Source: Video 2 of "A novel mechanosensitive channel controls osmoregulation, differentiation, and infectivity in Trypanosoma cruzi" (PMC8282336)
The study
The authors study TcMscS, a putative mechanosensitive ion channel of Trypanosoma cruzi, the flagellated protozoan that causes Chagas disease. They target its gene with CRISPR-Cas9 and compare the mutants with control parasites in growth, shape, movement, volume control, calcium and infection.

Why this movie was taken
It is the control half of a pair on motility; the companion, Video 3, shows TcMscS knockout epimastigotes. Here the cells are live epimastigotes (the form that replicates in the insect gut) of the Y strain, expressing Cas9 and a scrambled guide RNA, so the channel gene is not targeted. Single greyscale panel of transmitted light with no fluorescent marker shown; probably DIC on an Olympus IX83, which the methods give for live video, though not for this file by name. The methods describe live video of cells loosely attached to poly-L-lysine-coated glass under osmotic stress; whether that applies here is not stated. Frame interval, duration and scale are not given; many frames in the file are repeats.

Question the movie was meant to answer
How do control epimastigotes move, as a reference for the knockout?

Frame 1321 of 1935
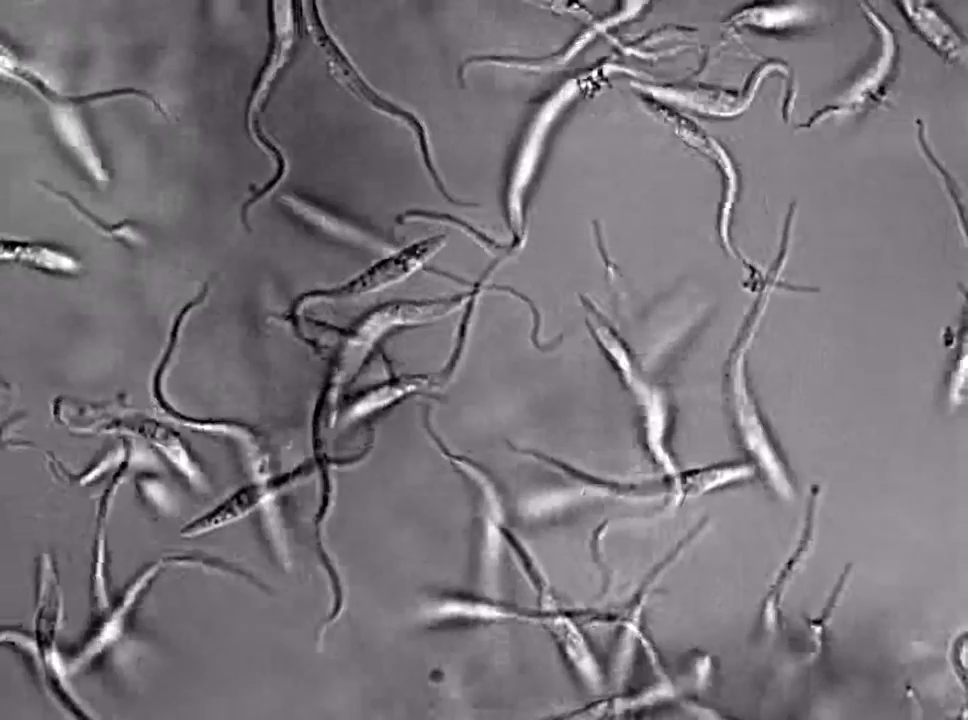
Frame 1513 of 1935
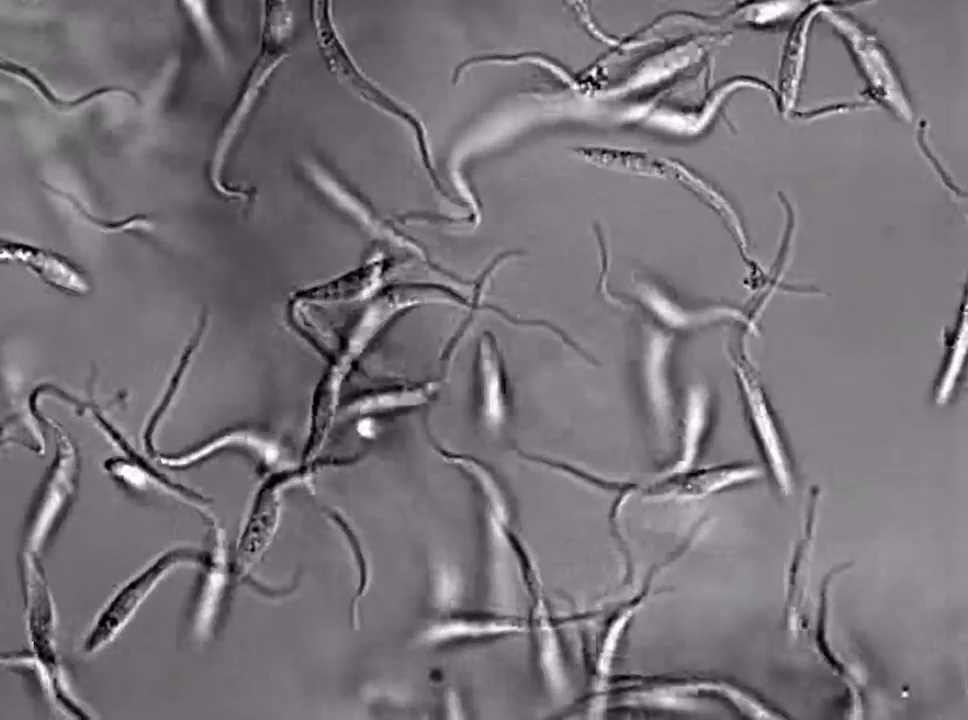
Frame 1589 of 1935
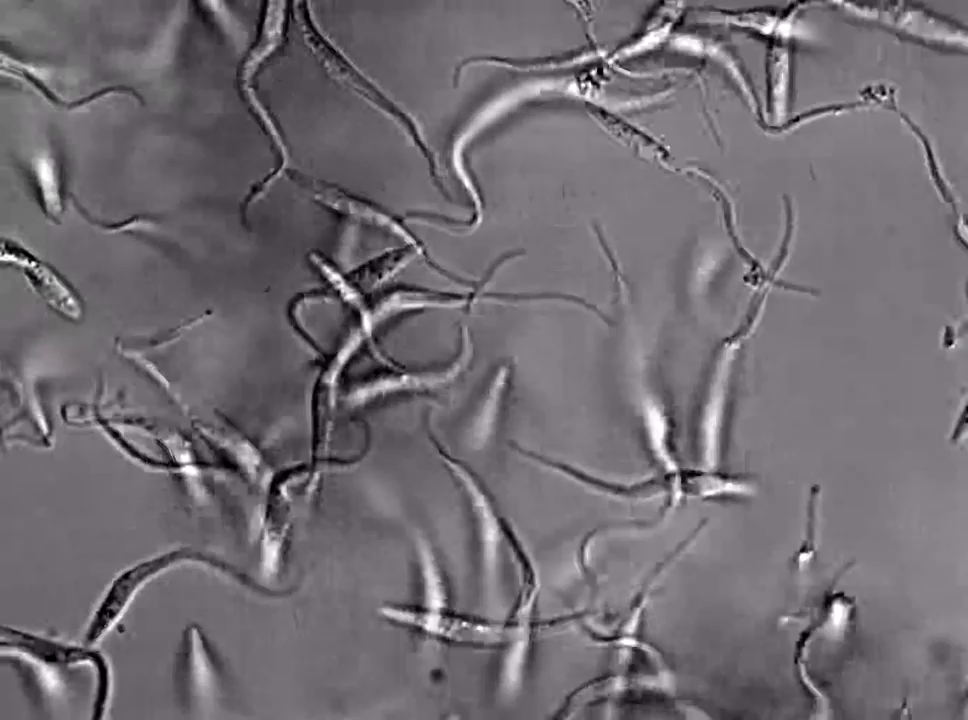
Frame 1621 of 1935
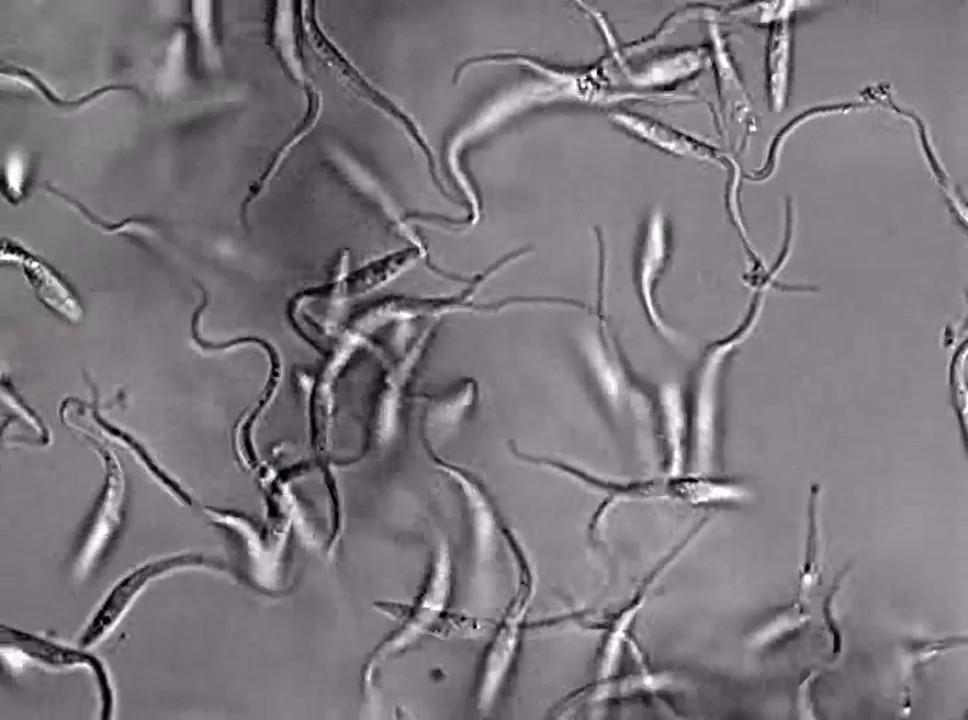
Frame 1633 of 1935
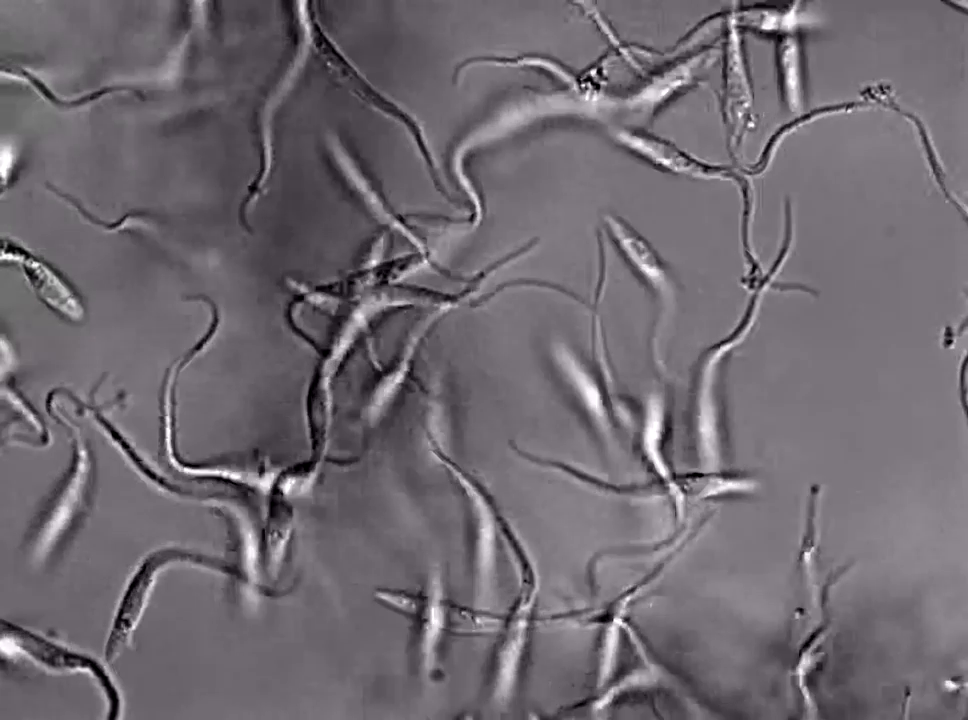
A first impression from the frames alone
The same sharp flagellar kink re-forms in almost the same place after the flagellum has passed through other shapes. Seen: at frame 1589 the distal flagellum runs straight from a held end to a sharp corner, then turns toward the body. At 1785 the same V is back, with tip and corner each almost where they were. In between (1621-1657) the flagellum is S-shaped or hooked, and at 1712 a U-bend lies near the same corner. The surrounding cells differ between 1589 and 1785, so this is not a replayed image. Inference: a purely propagating bend should be caught at varying distances from the tip. A repeated corner suggests a preferred hinge (a local weakness in axoneme or paraflagellar rod), a second intermittent adhesion point on the glass, or a beat cycle that always stalls against the held tip. The notes list this pose among many and do not mention that it recurs.

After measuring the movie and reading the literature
Recurring flagellum kink is a moving bend
In one parasite held by the tip of its flagellum, the same V-shaped kink returns because a bend sweeps along the flagellum to about the same place, and not because the flagellum has a fixed hinge there.

The first reader saw the same sharp V in a tip-held flagellum at frames 1589 and 1785 and suggested a hinge, a second contact with the glass, or a stalled beat. Not testable here: the real frame rate, the three-dimensional shape and the glass contact. Only one cell was traced.

The observation holds. All kept frames differ. In five of five V frames from two episodes the corner lies within about 13 px, at 96-118 px from the tip. Poses 1589 and 1785 differ by 8.8 px, rank 7 of 1353 distant pairs whose median is 50.7 px.

A fixed hinge is not supported. In three of three selected passes leading to the V or its neighbour pose, the main bend moves towards the tip: 190 to 112 px, 227 to 101 px and 244 to 96 px. At the supposed hinge site, 29 of 60 frames are nearly straight or bent the other way; 31 bend the V way, 14 of them strongly, so a mild preference is possible. Earlier poses recur in the same order (1573 with 1705, 1701 with 1765, 1713 with 1777). The V is thus one late stage of a repeated sweep.

The sweep is not a steady wave. The three passes were picked after seeing the kymograph. Across all 39 eligible windows only 10 show a strong tipward trend, 3 show the opposite and 26 neither, and single steps run 33 tipward to 22 bodyward. I therefore claim a moving bend in those passes only.

The corner probably looks sharp because a smooth U-bend turns out of focus: round at 1777, a bright point at 1785, an open loop at 1801. This is inference. The bend slows or turns back at 91-118 px at the end of all three passes, as a held tip might cause, but projection would look alike.

Nothing here needs new biology. Epimastigotes are reported to switch from tip-to-base to base-to-tip beating (PMC6737910), and to attach by the flagellar tip and keep beating (PMC10032539). Beats of 10-15 Hz are published, so aliasing of direction remains possible. What is left is one cell's recurring pose.

The source paper reports reduced motility in the knockout and traces no flagellum in the text, figures and files opened. The knockout movie has no comparable tip-held long flagellum in the frames viewed, so it is no test.

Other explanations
1. FIXED HINGE (about 4%). Predicts a constant arc length and lasting weakness. Against: the bend sweeps from 244 to 91 px, and 29 of 60 frames are nearly straight or oppositely bent at the V site. For: 31 of 60 frames bend the same way there, 14 strongly, so a mild preference for that region is not excluded.
2. SECOND GLASS CONTACT at the corner (about 5%). Predicts a fixed point. Against: the bend arrives there through other positions (x 116-245, y 296-463 over the passes), and from 1793 to 1805 the corner shifts from about (120, 358) to about (133, 312) (by eye). A brief contact in 1781-1789 was not tested.
3. STALL AGAINST THE HELD TIP (about 25%, not exclusive). For: steps shrink in pass C (-42, -31, -17, -12, -11, -3) and the last step is small or reversed in A (-6) and B (+10). Against: the loop seems nearer the tip at 1593, 1601 and 1805 (by eye), and foreshortening as the flagellum leaves focus would also look like slowing.
4. STROBOSCOPIC ALIASING of a faster beat (about 15% for the direction). Published beat is 10-15 Hz (PMC4636178). Smooth changes of pose argue against it but do not exclude it. No hinge would be needed.
5. DIFFERENT CELL or replayed frames (under 3%). Frames are distinct; tip SD is 7-8 px over the traces.

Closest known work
NEAREST: PMC6737910 (passages opened). It states that T. cruzi epimastigotes normally beat tip-to-base and can switch to an asymmetrical base-to-tip beat that reorients the cell, citing Ballesteros-Rodea 2012 (not found by search, a check, not read). Same: bends moving from body to tip, and both directions in one species. Left as new: only that one tip-held cell returns to the same pose in 2 episodes.
PMC10032539 (passages opened): epimastigotes attach by the anterior flagellar tip, keep beating while tethered, and can have secondary adhesion points. No waveform trace in the passages read.
PMC4636178 (passages opened): beat 10-15 Hz, persistent and tumbling modes.
PMC2894934 (passages opened): paraflagellar rod changes in bent flagella; no recurrent hinge in the passages read.
PMC8777028 (passages opened): restates tip-to-base beating and tumbling.
PMC9536576, PMC7595685 and PMC5110981: abstracts only.

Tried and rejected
A general claim of body-to-tip waves was dropped after the unselected windows (10 tipward, 3 bodyward, 26 neither of 39) and steps (33 tipward, 22 bodyward). Over the wider episode windows first chosen, the largest-bend slope for pass B had r -0.03, because the measure jumped to the distal hook; pass A had r -0.72, and windows 1501-1529 and 1625-1669 had r -0.56 and -0.52. Frame 1561 is unreliable through overlap; point curvature spiked at 1561 and 1589 and was not used. The largest bend can switch identity between frames, so some bodyward steps may be switches; this was not resolved. Whole-image differences between movies (14.6 against 4.9) are confounded by density and cell form. Frames before 1501 and after 1789 are by eye only.

